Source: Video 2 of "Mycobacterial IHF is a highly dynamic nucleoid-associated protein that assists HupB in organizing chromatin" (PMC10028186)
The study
The authors examine how two DNA-binding nucleoid-associated proteins, msIHF and HupB, contribute to chromosome organization in the rod-shaped bacterium Mycobacterium smegmatis.

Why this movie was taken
To compare the two proteins when chromosome topology is disturbed. Novobiocin inhibits gyrase and relaxes DNA. Left panel: strain making msIHF-EGFP; right panel: strain making HupB-EGFP, each in place of the native protein. Green is the EGFP-tagged protein; the blue image is presumably transmitted light. Cells grow in a microfluidic chamber under wide-field time-lapse microscopy, one image every 10 min; the printed clock runs from 0 to 1320 min. The methods give about 6 h in fresh medium, 6 h with 50 µg/ml novobiocin, then a wash of 8 h; this totals less than the clock, so exact switch times in the movie are uncertain. Scale bars 2 µm.

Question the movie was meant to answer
Does the distribution of each tagged protein inside the cells change during novobiocin exposure and after washout, and do the two strains differ?

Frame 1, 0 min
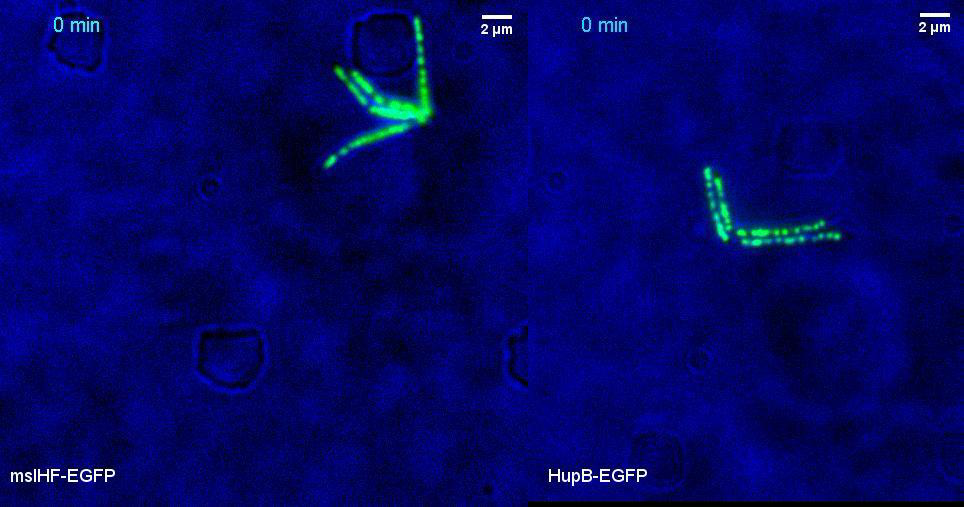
In both strains the chromosome is spread along most of the rod, and the tagged protein marks it as a row of beads, the state before drug if the stated schedule holds. HupB, an HU-like protein, and msIHF, an actinobacterial protein distinct from classical IHF, bind DNA and help fold it. Gyrase meanwhile adds negative supercoils and removes the positive ones that replication and transcription generate. Novobiocin blocks gyrase's ATPase, so the coming exposure asks whether each protein's distribution depends on that supercoiling, and whether it recovers after washout.

HupB-EGFP forms distinct, fairly regular foci along four slender rods or rod segments. msIHF-EGFP is also beaded toward the outer ends of its cells but looks more continuous elsewhere, partly because cells crowd and overlap where they meet, so I would not yet call this a difference between the proteins. The beads probably reflect locally compacted DNA regions rather than separate chromosomes, as beaded mycobacterial nucleoids are known from other work.

Both groups splay from a shared point, and the HupB cells lie in two paired arms. That fits recent growth and V-snapping, in which mycobacterial daughters hinge apart after division, though a single frame cannot show growth itself.

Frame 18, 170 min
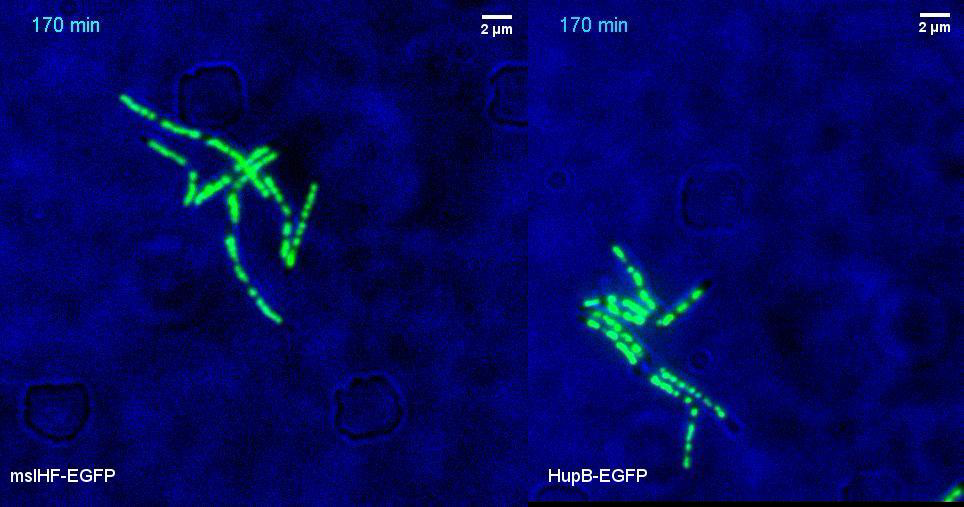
Both strains are growing and dividing, and both proteins remain chromosome-bound in beaded rows, as expected before drug if the stated schedule holds. The rods lengthen and their rows of beads become separated by dark gaps, so there are now clearly more nucleoid-bearing segments in each group. The gaps probably mark segregated sister chromosomes and division sites, though a gap alone does not prove a finished septum.

V-snapping is now visible directly. An msIHF cell that was straight at the start had bent sharply by 30 min, and a HupB pair opened by 60 min. Between 140 and 170 min a HupB cell swung out of its parallel arm. Such abrupt hinging is known to follow fracture of the outer wall at the septum.

Dark tips beyond the last bead at several outer poles probably are DNA-free cytoplasm, consistent with mycobacterial growth at the poles. With the msIHF cells spread out, their beads resemble HupB's, so the earlier continuity was probably largely overlap.

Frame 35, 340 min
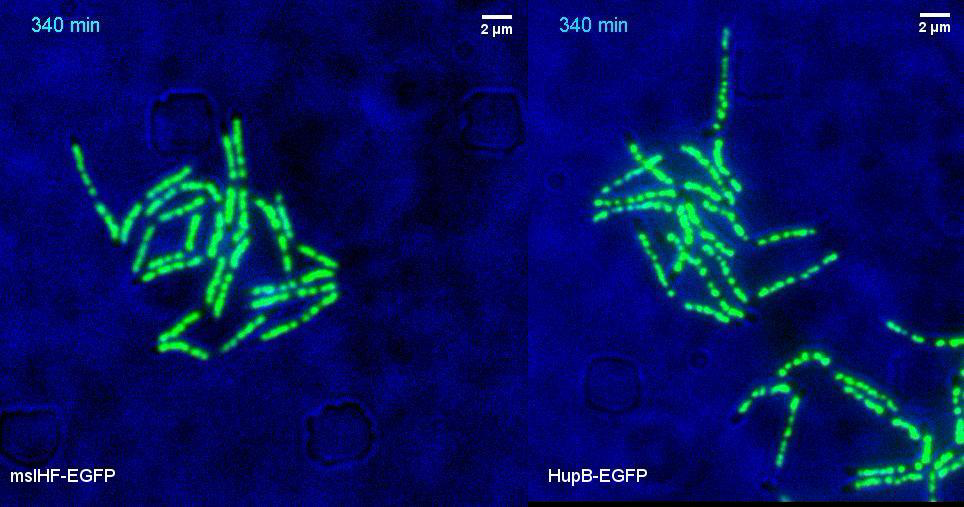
Both strains complete roughly another round of growth and division, so by 340 min each group holds about twice as many rods, and each rod still carries a beaded chromosome. Neither protein has dispersed or condensed. If the stated schedule holds, this is the last drug-free state, the baseline for novobiocin.

Daughters keep V-snapping: the long curved msIHF cell kinks into a sharp corner by 230 min, and an outer HupB cell swings upright over the same time. Growing sisters then slide side by side, packing into parallel bundles, probably because they stay hinged near their shared pole. Dark caps at some hinges suggest that young poles can also lack DNA. The second HupB group is partly a shift in the field, so I do not count it as growth.

In well-separated rods HupB forms finer, more discrete beads, while msIHF often fills longer stretches. Overlap therefore may not explain all of the earlier continuity, though focus could contribute.

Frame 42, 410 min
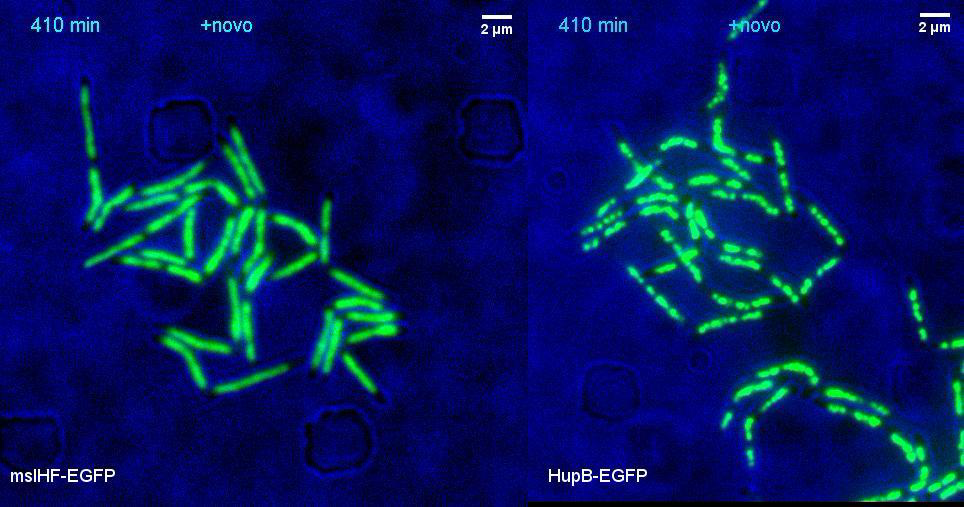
MsIHF loses its beaded pattern soon after novobiocin arrives, while HupB keeps its own. The drug label, first printed at 350 min, confirms the earlier notes as the drug-free baseline. msIHF rods are still clearly beaded at 360 min, but a single interval later, at 370 min, neighbouring beads have largely merged, and by 380 min most rods are nearly smooth and stay so, with breaks mostly between sister cells. The msIHF band also becomes about a fifth wider by 410 min, while HupB's does not. That is far quicker than one cell cycle, so existing protein must have redistributed.

With gyrase blocked, loss of negative supercoils probably either releases msIHF into the cytoplasm or loosens the compacted domains it marks. Dark caps persist at several msIHF poles; if those are cytoplasm, they argue against fully free protein, but the frames cannot settle this.

HupB stays in discrete clumps, as reported before for HupB-EGFP under novobiocin (PMC6761567), though some are now coarser and less regular. Its clustering seems less dependent on gyrase activity, as far as separate fields allow comparison. Between 360 and 380 min, cells in both strains still hinge apart, so already-started divisions can finish separating under drug.

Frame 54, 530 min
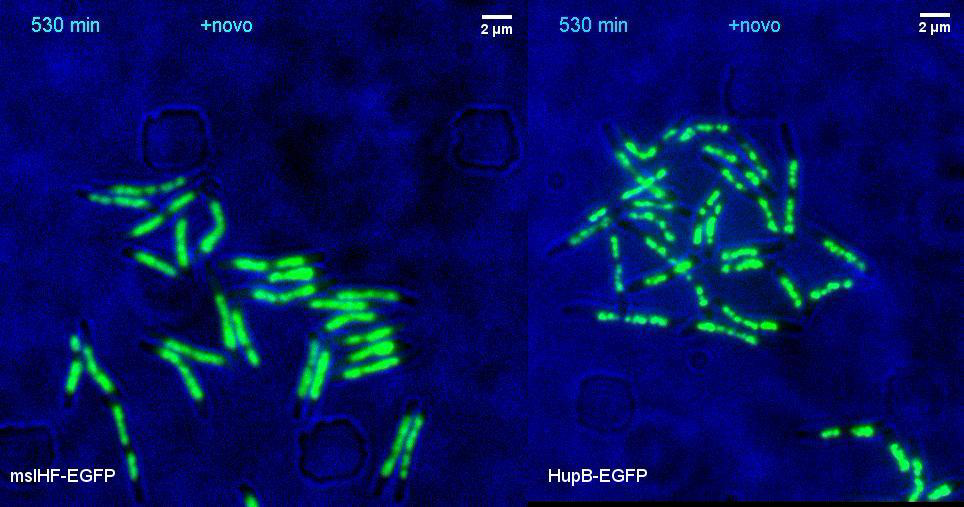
Blocked gyrase now appears to uncouple cell growth from chromosome expansion in both strains. Poles keep extending, but the DNA-marked region does not follow. A HupB rod at the group's upper outer edge is longer, yet its beads span about the same length, leaving a long dark cap inside its transmitted-light outline. Many other HupB and msIHF cells have similar caps by 530 min. Novobiocin is known to slow or stall replication in M. smegmatis (PMC6761567), probably by letting positive supercoils accumulate, so chromosomes may enlarge little while wall synthesis continues, though some nucleoid compaction could contribute. At lower doses, earlier work instead saw HupB clusters move apart along elongating cells (PMC6761567); the higher dose used here may explain the difference.

The caps also bear on the earlier uncertainty: msIHF is largely absent from them, so most of it probably stays on the nucleoid. Its smoothness then more likely reflects loosened or redistributed binding than wholesale release. Some msIHF cells become lumpy again from about 470 min, without regaining their fine beads, while HupB keeps discrete clumps.

Cells shift and the second HupB group is largely lost by 490 min, so cell numbers cannot measure division here.

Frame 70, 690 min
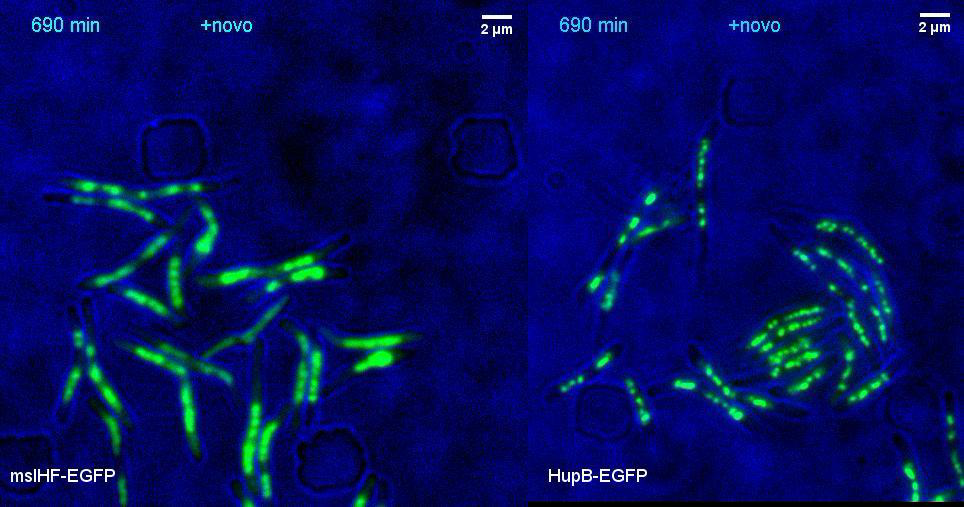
Blocked gyrase still leaves the poles extending without matching chromosome growth, so the DNA-poor caps lengthen further. The HupB rod that stands apart from 590 min keeps a short row of separate beads within a much longer outline, with almost none of the protein near its ends.

msIHF now responds unevenly. The outer, splayed pair has regained lumps spaced along its length under drug, whereas several other cells remain smooth and bright. Partial recovery of supercoiling is plausible, because novobiocin is known to raise gyrase and lower topoisomerase I in M. smegmatis (PMC4770202), but rearranged domains could look the same. Faint msIHF signal tapers into some caps, so a small unbound pool or sparse DNA may reach there.

One hinged msIHF pair, seen by 560 min, stays thin, dim and nearly uniform without obvious growth, so it may have lost contents or viability. HupB also varies from cell to cell: the packed bundle keeps rows of several beads, coarser and shorter than before drug, while outlying cells hold only a few large, bright clumps separated by long dark gaps. HupB stays clustered, then, but how its clusters spread along the cell does depend on gyrase. Many cells leave both fields, so counts cannot measure death or division.

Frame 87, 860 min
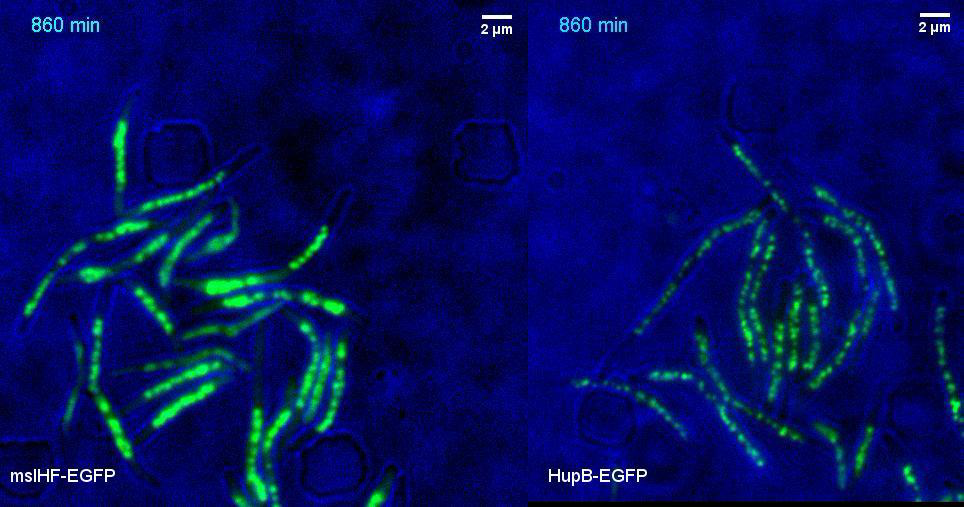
Both strains now recover as the novobiocin washes out: the drug label is gone by 720 min, and chromosomes spread back into DNA-poor cell ends. HupB shows this first. By about 780 min many rows of beads are longer and finer, and by 860 min they run almost the full length of several rods, which are themselves elongating. In the packed bundle the rows gain roughly half their length from 710 to 860 min while total HupB signal hardly changes and the beads dim. Existing HupB is therefore being spread thinner, probably over nucleoids that unfold, or over DNA that resumes replication faster than new HupB accumulates. The HupB cells with the largest clumps leave the field by about 790 min, so their recovery is unknown.

msIHF recovers later and less evenly. Fine beads return in several rods mainly from 800 to 860 min, but bright lumps, smooth stretches and some long dark caps remain. Restored supercoiling probably rebuilds the domains that msIHF marks. msIHF rods hinge sharply at dark gaps by 820 and 860 min, consistent with V-snapping after division.

The dim hinged msIHF pair stays smooth. A second, curved cell, bright and swollen under drug, suddenly loses much of its signal between 710 and 750 min and stays dim and spindle-shaped, perhaps through leakage or death.

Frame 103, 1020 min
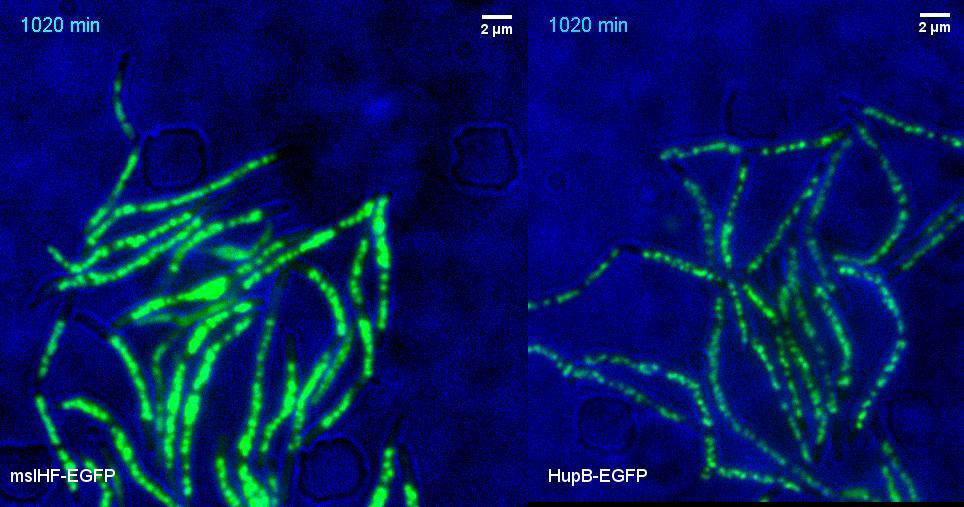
Both strains are now growing and dividing again, and msIHF catches up with HupB as chromosomes refill most rods. In the msIHF cluster, a bead row advances stepwise from about 940 to 1020 min along a long, previously dark cell outline. This gradual filling fits resumed replication and segregation better than quick relaxation of a compacted nucleoid, though sliding cells could contribute.

Fine msIHF beads return in most rods, probably as gyrase restores supercoiled domains. Recovery remains uneven: one cell keeps a broad, bright mass even as beads extend beyond it, perhaps reflecting unsegregated DNA, while the dim, spindle-shaped cell, a different cell from the hinged pair, stays smooth without growing.

HupB beads reach close to most poles and are again fine and regular, though still clearly dimmer than before drug, so HupB may not yet have caught up with the restored chromosome length. Renewed V-snapping, with msIHF cells hinging by 890 and 980 min and HupB cells by 950, 960 and 1010 min, shows that daughters can complete separation after washout. Another msIHF rod turns more gradually between 900 and 940 min, probably pushed by growing neighbours.

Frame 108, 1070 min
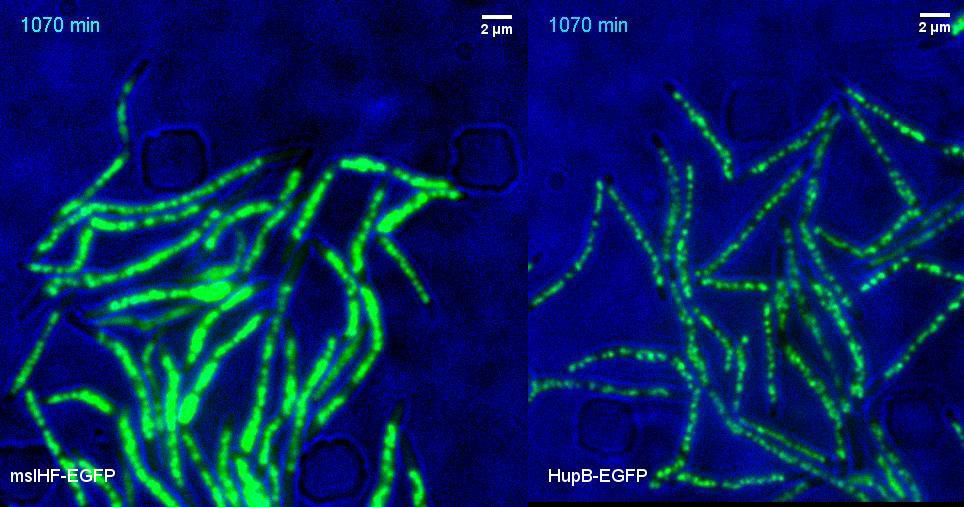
Both strains now go through a cluster of cell separations, probably including divisions delayed by novobiocin, as chromosomes refilled by gyrase recovery are parted between daughters. In one outer msIHF lineage, cells V-snap in sequence: the hanging rod breaks outward by 1030 min, its neighbour hinges by 1040 min, and another joint bends by 1060 min. HupB cells do the same, with a curved rod kinking sharply by 1030 min and the uppermost chain folding at its joint from 1040 min.

The msIHF daughters are unequal: across the first hinge, one carries a broad, bright mass while the other has a dimmer row of fine beads. Division therefore can go ahead before msIHF organization is restored everywhere, perhaps with more DNA left in one daughter, though focus could exaggerate this.

HupB stays finely beaded in every daughter that can be resolved. Some msIHF rods still keep long dark caps, and the swollen bright cell remains, so recovery is incomplete.

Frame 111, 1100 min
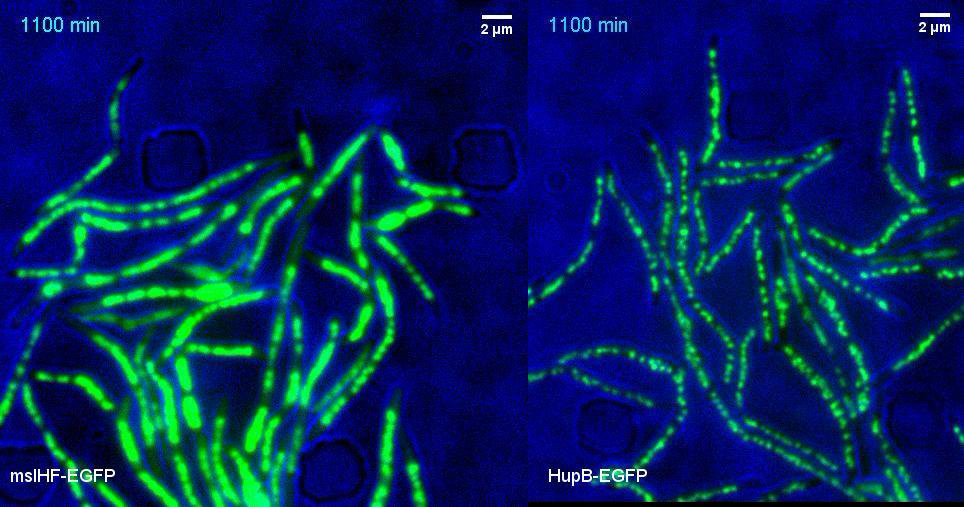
Both strains are still working through their run of delayed separations, most of them seen as abrupt one-interval hinges that fit outer-wall fracture rather than gradual bending. In msIHF, a short cell snaps upright at the cluster's upper edge by 1080 min, a rod in the lower bundle swings almost crosswise by 1090 min, and the long curved cell kinks midway by 1100 min. In HupB, a long diagonal rod folds by 1080 min, leaving one segment beside its neighbour. The uppermost HupB pair then swings upright by 1100 min, and one member also bends sharply at a new joint.

Because these joints yield at different times, the lineages are probably not tightly synchronized by drug release.

HupB stays finely beaded on both sides of its new hinges. msIHF still mixes beads with bright, smooth lengths, some in widened cells, and long dark ends persist beside the central hinge. Chromosome refilling there evidently lags behind separation, though softer focus at 1090 min limits comparison of msIHF bead detail. The swollen, bright cell shows no clear recovery.

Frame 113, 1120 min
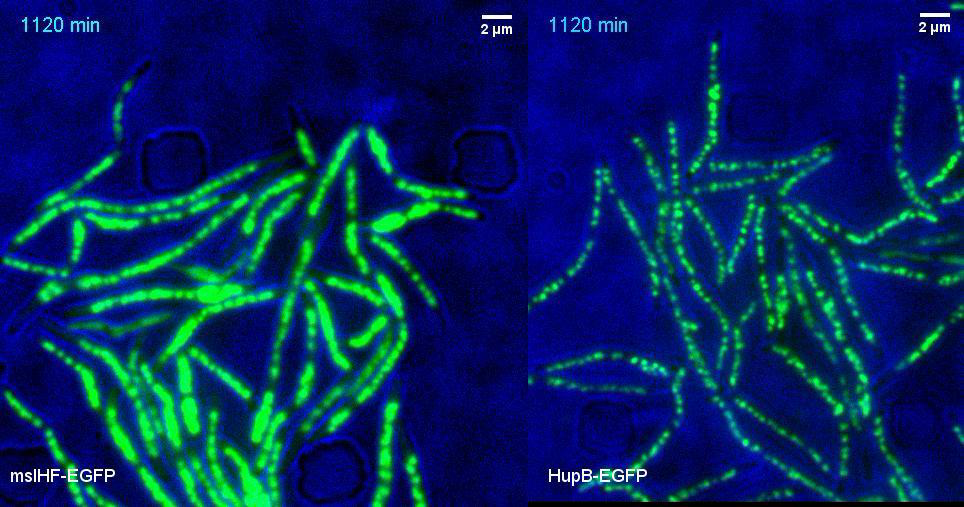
Both strains keep separating daughters, while crowding also turns cells that have already separated. In the middle of the msIHF cluster, a bright rod reverses its tilt by 1110 min and then holds it, as expected after V-snapping or a sudden release from its neighbours. In HupB, the paired rods at the upper outer edge are still parallel at 1110 min but splay wide by 1120 min, which fits outer-wall fracture more clearly.

A nearby msIHF rod instead pivots in two smaller steps about its hinge, probably pushed by growing neighbours. Not every recent swing need therefore mark a fracture, and 10-min sampling cannot time the breaks.

That pivoting rod also changes from a mostly smooth bar to a fine bead row, consistent with msIHF domains re-forming, although sharper focus may contribute. The swollen cell's bright mass now looks two-lobed, perhaps DNA beginning to part or simply overlap. HupB stays finely beaded throughout.

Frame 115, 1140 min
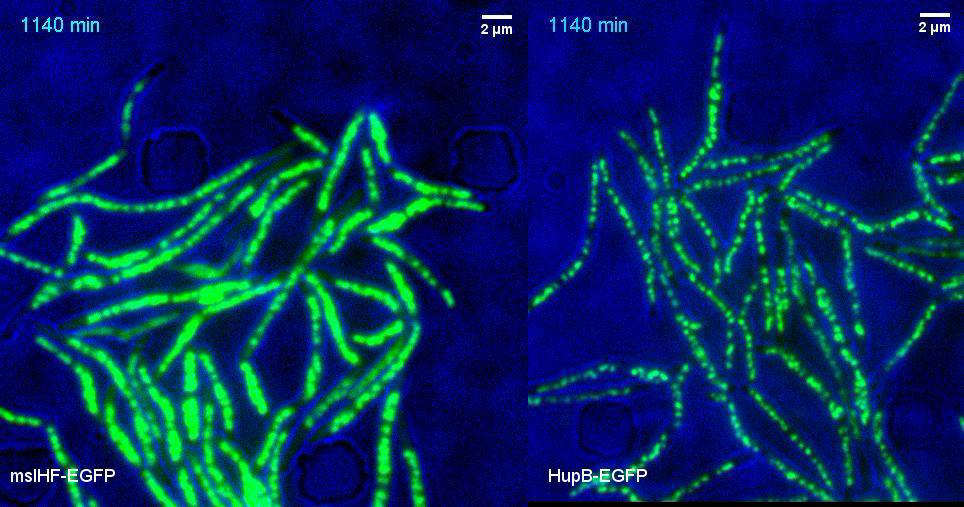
Both strains continue their delayed separations, and the long msIHF lineage through the middle of the cluster now comes apart at more than one joint. By 1130 min its lower rod has shifted out of line with the upper one at a dark gap, and its far end hinges against a short, bright cell. Both joints bend further by 1140 min. Beside it, a rod that hung straight at 1120 min has its lower half folded back by 1130 min. Such sudden bends at nucleoid-free gaps fit outer-wall fracture, while the later bending may be growth and crowding.

Across the lower hinge, the short cell is wide and densely labelled while its partner is a dimmer bead row, again suggesting unequal msIHF-marked DNA between relatives. A thin rod in the lower bundle instead turns in two steps, probably pushed.

A long HupB rod at the group's far edge tilts by 1130 min, then kinks sharply by 1140 min, with fine beads in both arms. The swollen msIHF cell's lobes do not part further, so overlap may explain them better than DNA segregation.

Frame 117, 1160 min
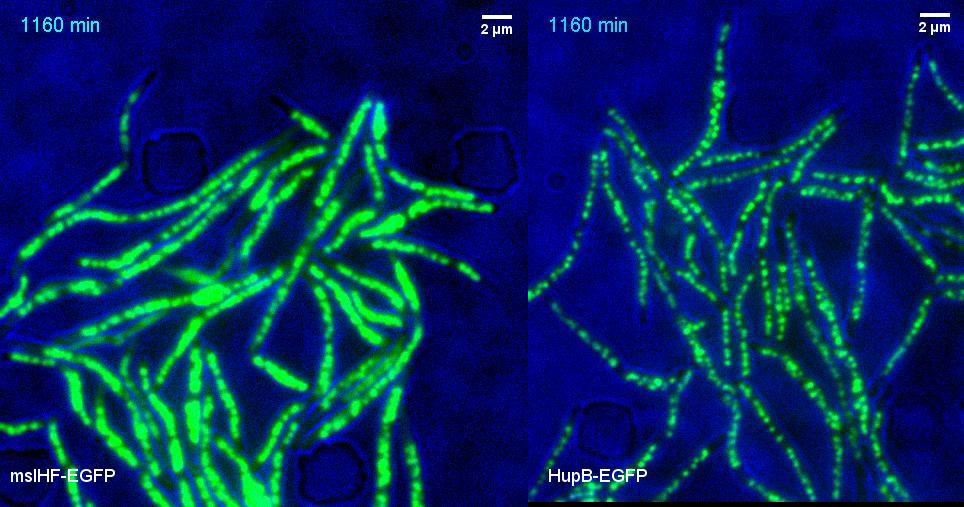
Both strains are still separating daughters after washout, but some of the motion now is further folding at hinges that have already given way. The short, dense msIHF cell at the lower joint of the central lineage folds toward its partner, reaching nearly a right angle by 1150 min and closing only a little more by 1160 min. That suggests the outer wall had already broken and growth or crowding is now turning the cell about a remaining connection. A neighbouring rod also pivots about the central hub, toward the short cells beside it.

HupB cells move more abruptly. By 1150 min the paired arm at the group's outer edge is replaced by one rod at a new angle, and two rods form a sharp inverted V on the opposite side. These fit V-snapping, though cells entering or leaving the field make lineage uncertain.

HupB remains finely beaded in most rods. msIHF beads persist in the thinner rods, but the short hinged cell stays densely labelled beside its dimmer partner. The swollen and spindle-shaped cells show no clear recovery, so normal chromosome organization has not returned to every msIHF cell.

